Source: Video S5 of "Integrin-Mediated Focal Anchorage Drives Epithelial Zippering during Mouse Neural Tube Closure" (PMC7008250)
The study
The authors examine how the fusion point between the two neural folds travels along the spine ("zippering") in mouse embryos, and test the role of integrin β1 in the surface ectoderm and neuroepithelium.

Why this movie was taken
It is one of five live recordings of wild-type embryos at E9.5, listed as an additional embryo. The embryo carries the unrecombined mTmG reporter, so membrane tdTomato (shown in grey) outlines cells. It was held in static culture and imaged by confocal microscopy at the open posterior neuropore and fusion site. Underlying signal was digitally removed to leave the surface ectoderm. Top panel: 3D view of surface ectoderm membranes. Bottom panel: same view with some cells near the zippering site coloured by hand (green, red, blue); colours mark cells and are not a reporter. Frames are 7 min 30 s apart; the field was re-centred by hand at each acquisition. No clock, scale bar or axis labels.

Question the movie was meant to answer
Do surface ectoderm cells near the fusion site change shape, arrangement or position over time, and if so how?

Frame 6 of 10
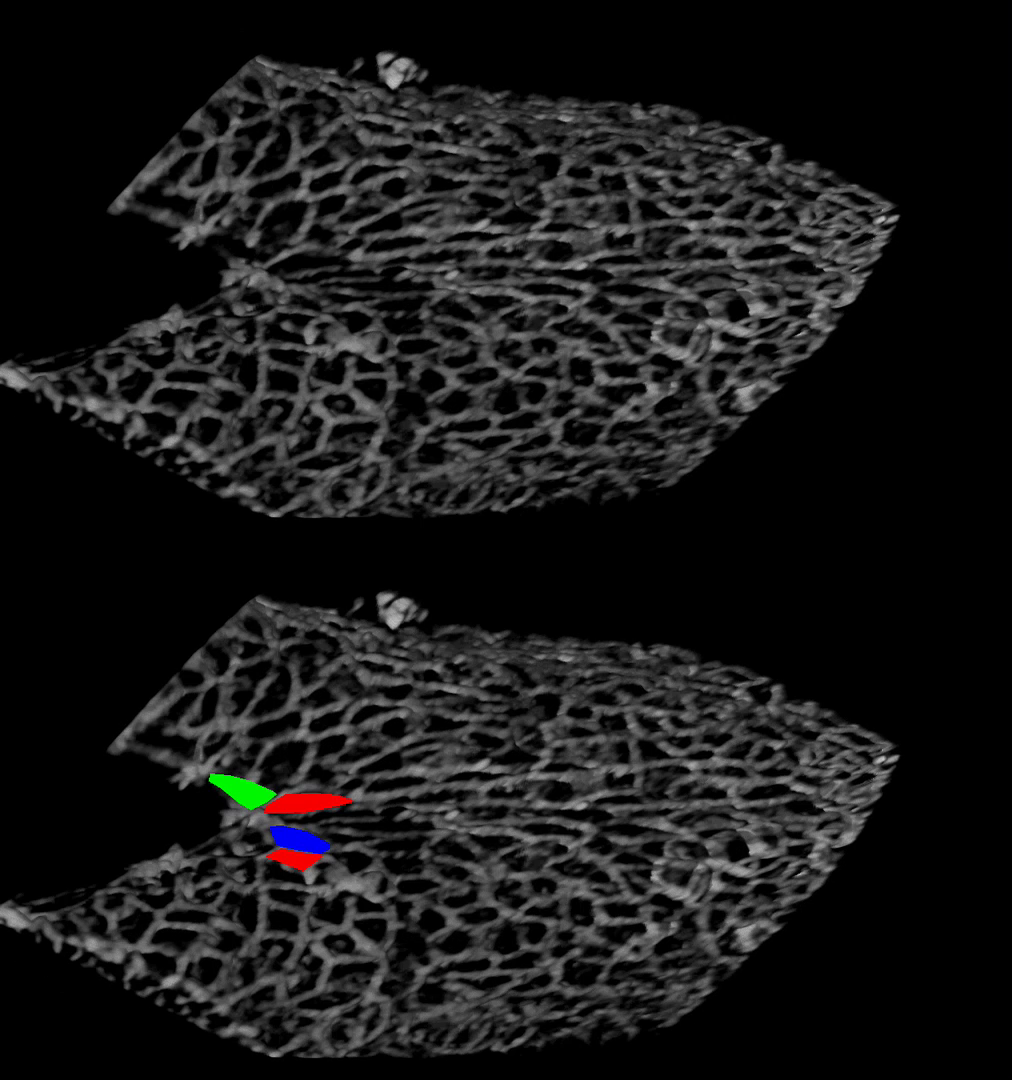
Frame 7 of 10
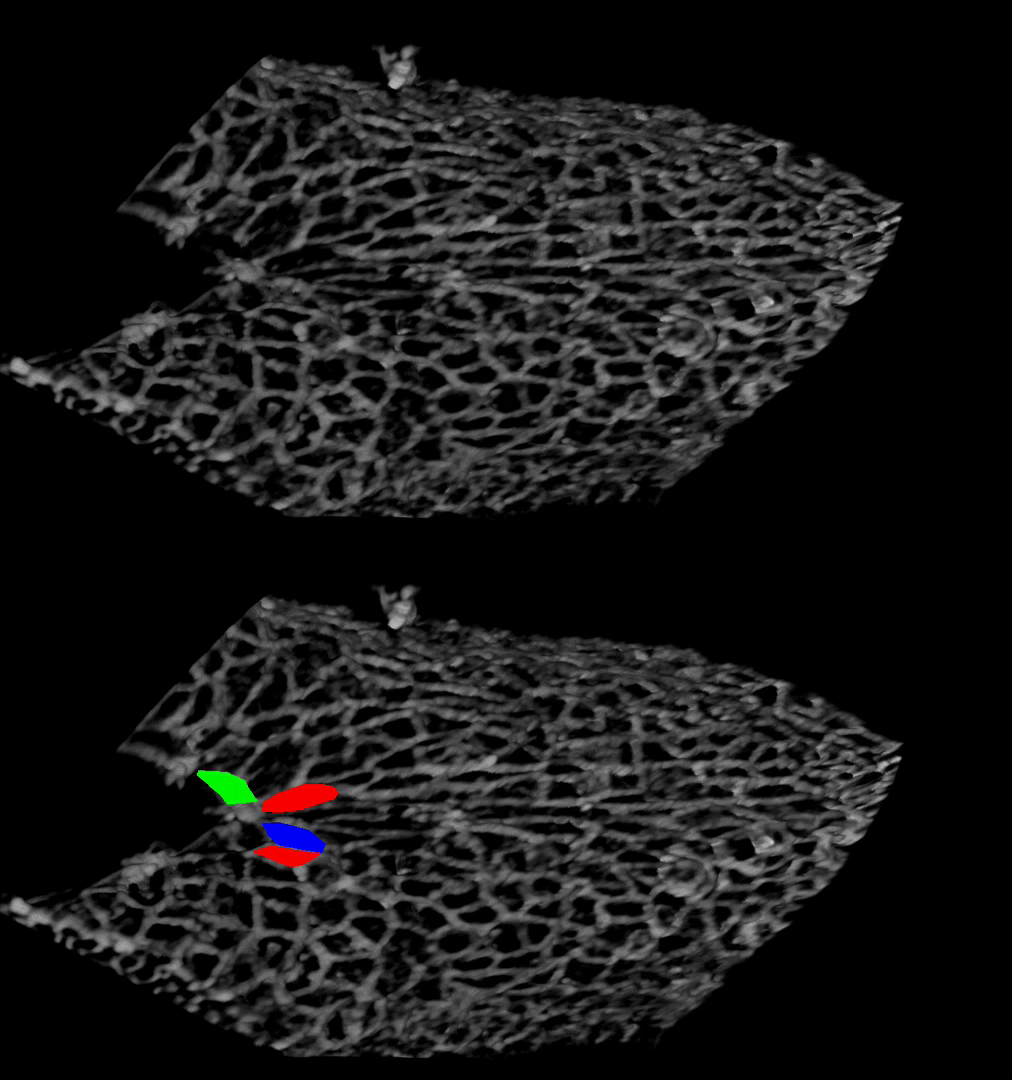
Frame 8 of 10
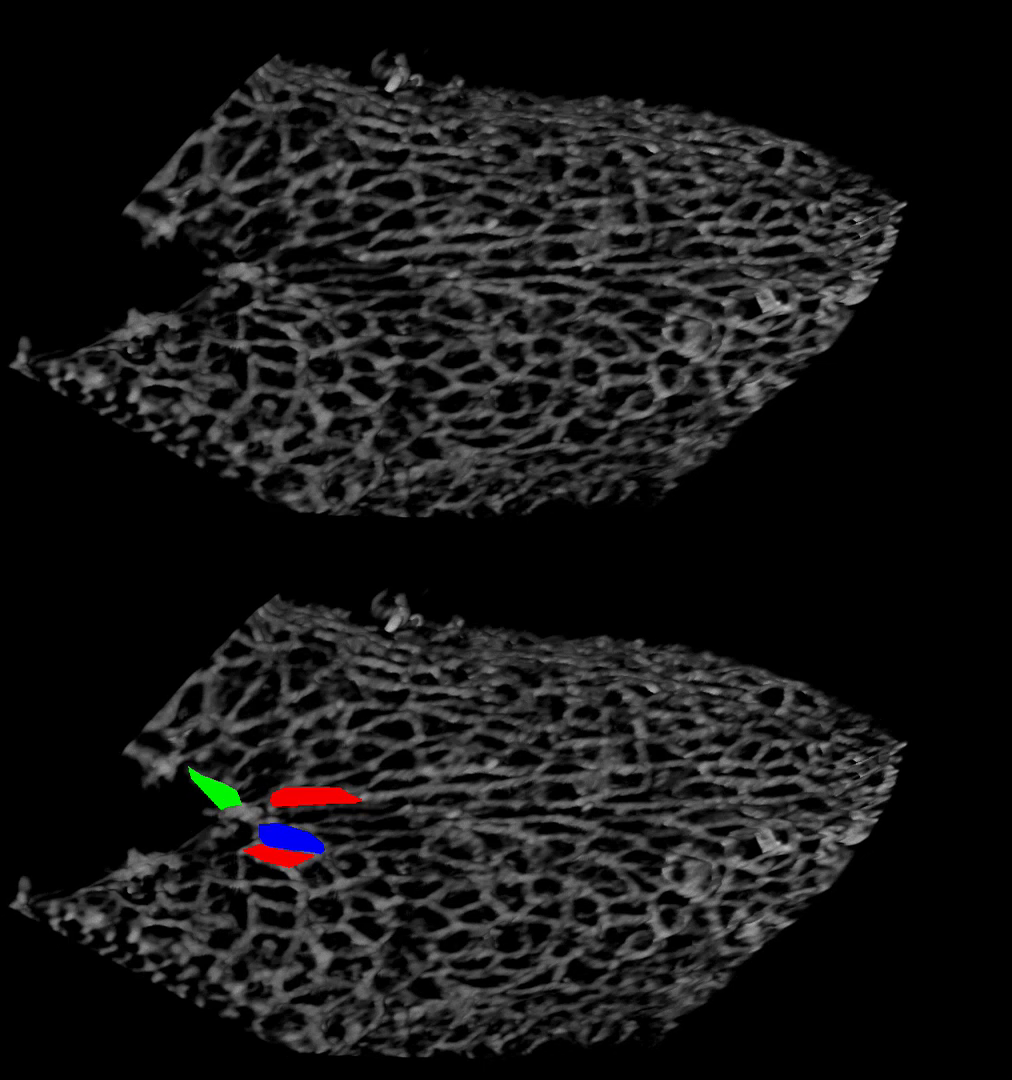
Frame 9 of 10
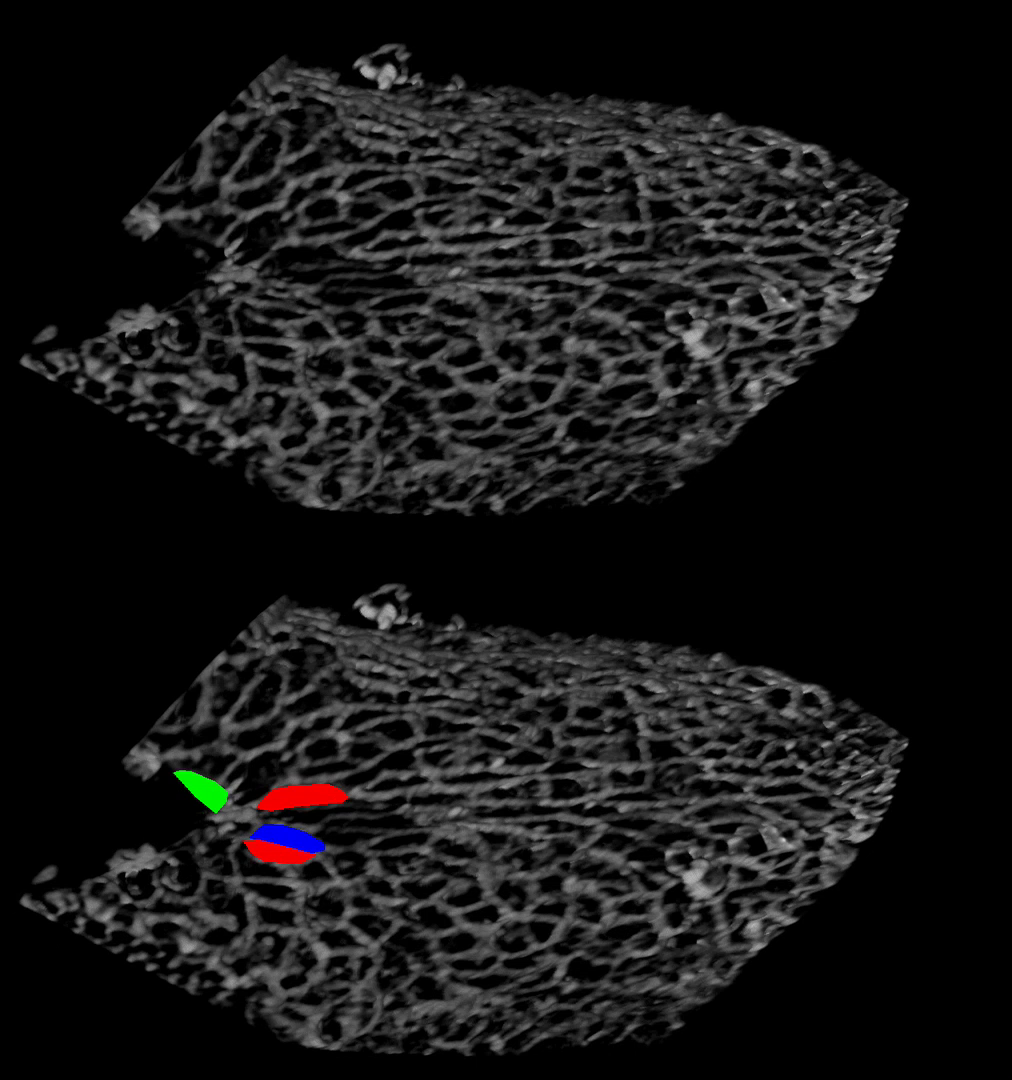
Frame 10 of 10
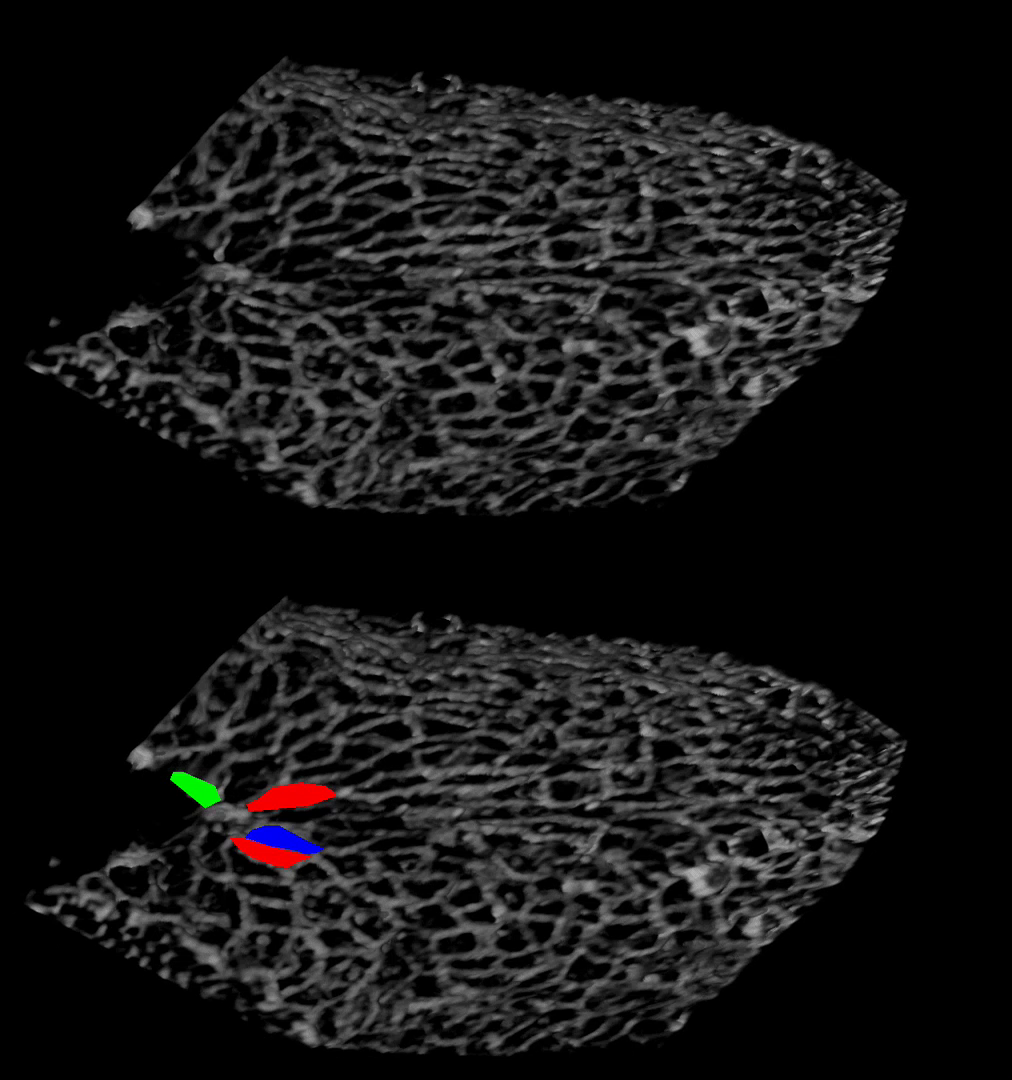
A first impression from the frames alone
The rim cell and its elongated neighbour lose their contact while both still point at the apical membrane knot. Seen: the two cells share a long edge in frame 6 and only a corner in frame 7. In frames 8-10 they are separated, with unmarked dense membrane between them. Known: exchange of cell partners at the apex is a proposed step in zippering, and the half-rosette is usually described as a stable arrangement. Inference: a junction may have shortened and been lost, so that the fan persists while its members change neighbours. The edge first lengthens (frame 6) and then collapses, which would fit an unstable junction rather than smooth drift. Redrawn outlines could exaggerate the gap.

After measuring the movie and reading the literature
Two zippering cells drift apart; partner swap unproven
In one mouse embryo, two neighbouring cells at the closing tip of the neural tube slowly move apart with a space or unmarked cell between them, but the sudden break in the coloured outlines is partly a drawing effect and a true swap of neighbours is not shown.

The test that would settle the claim, following the shared junction through the raw volumes, cannot be run. What follows concerns one pair of cells in one embryo.

As the neural folds zip together, surface ectoderm cells at the rim narrow to a point at the zipper and then slide rostrally over the closed tube. The first reader saw a rim cell (green) and its elongated neighbour (red) lose their common edge between frames 6 and 8 and proposed a change of neighbours.

The coloured outlines do part: at most 8.5 px apart in frames 1-7, then 27-31 px. The other marked same-fold pair stays together. However, drawn contact had already vanished in frame 4 and returned, so a distinctive lengthening followed by collapse is not supported. In frame 8 the red outline jumps forward while its tissue does not, then returns. The green outline also follows its rostral membrane inconsistently, although by how much is uncertain.

To avoid the outlines I tracked membrane features in the unmarked panel. They were already 15 px apart in frame 6 and reached 28-33 px by frame 10 with four of five patch sizes; the fifth was unreliable. The movement is gradual. It is also local: across 351 control pairs the median change from frame 7 to 10 was 3 px and only 3 reached 12 px, two of them at this site, against 10-16 px here. This contradicts my own first reading that drawing error explained most of it. By frames 9-10 a dark lumen with membrane on each side lies between the cells.

So separation is seen. Loss of a junction and insertion of another cell are inference. The 15 px already present in frame 6 speaks against a junction lost between frames 6 and 8; the apparently enclosed green cell in frames 3-4 speaks for an earlier contact. Poor matching between frames 5 and 6 prevents a decision.

Elsewhere, 14 of 14 same-fold pairs that start in contact in three other embryos stay within 9.2 px. One mmc6 pair instead closes from 14 to 1 px, so contacts in the outlines can change. This embryo's event is not a shown rule.

The source paper already describes a transitory semi-rosette with cells leaving rostrally (Figures 6L and 7H). A later mouse paper lists midline partner exchange as a step of zippering. What is left as new is a single same-fold separation, an unproven variant of a known kind of rearrangement.

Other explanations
1. True same-fold neighbour exchange, with junction shortening and an unmarked cell reaching the knot (about 25%). For: local separation above controls; lumen between the cells; in frames 3-4 green seems enclosed by a membrane next to red. Against: 15 px apart already in frame 6; no junction can be followed; 0 of 14 pairs repeat it.
2. Surface-subtraction, tilt or viability effect (about 10%). For: patch matching of red falls to 0.29 from frame 5 to 6, with holes and debris in frames 3-5. Against: matches of 0.60 or more and small closure errors in frames 6-10.
3. Lost cell identity between frames 5 and 6 (about 5%). For: red area 969, 1203, 1393 px and blue 1586, 1022 px. It would not remove the frame 6-10 separation.
Pure redrawing with no tissue movement is excluded by a check.

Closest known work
Nearest, opened: PMC7008250, sequential entry and rostral exit of cells at the same site; left over is the separation of one same-fold pair.
PMC13754217, opened (passages): mouse spinal zippering, "midlines cell partner exchange" as the last step; across the midline, not within a fold.
PMC7614165, opened (passages): same sequence, with advice on drift correction and intervals under 5 min.
PMC6069860, opened (passages): hindbrain neuropore cells gather, then are released after closure; different site and time.
PMC8126771, opened (keyword passages): nothing on this point there.
Hashimoto 2015 (Ciona, sequential contraction and exchange of apical junctions): not opened; known through the citing papers.

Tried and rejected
My first reading, that the parting was mostly redrawn outlines, was withdrawn after outline-free tracking and 351 control pairs. Uniform stretch was rejected as the whole cause by the same test. "Filled only by dense membrane" was rejected for frames 9-10 (lumen). Knot position by brightness and the smallest tracking patch were unreliable and not used. The a check spike series is kept only as weak evidence, because the feature may change between frames 8 and 9.

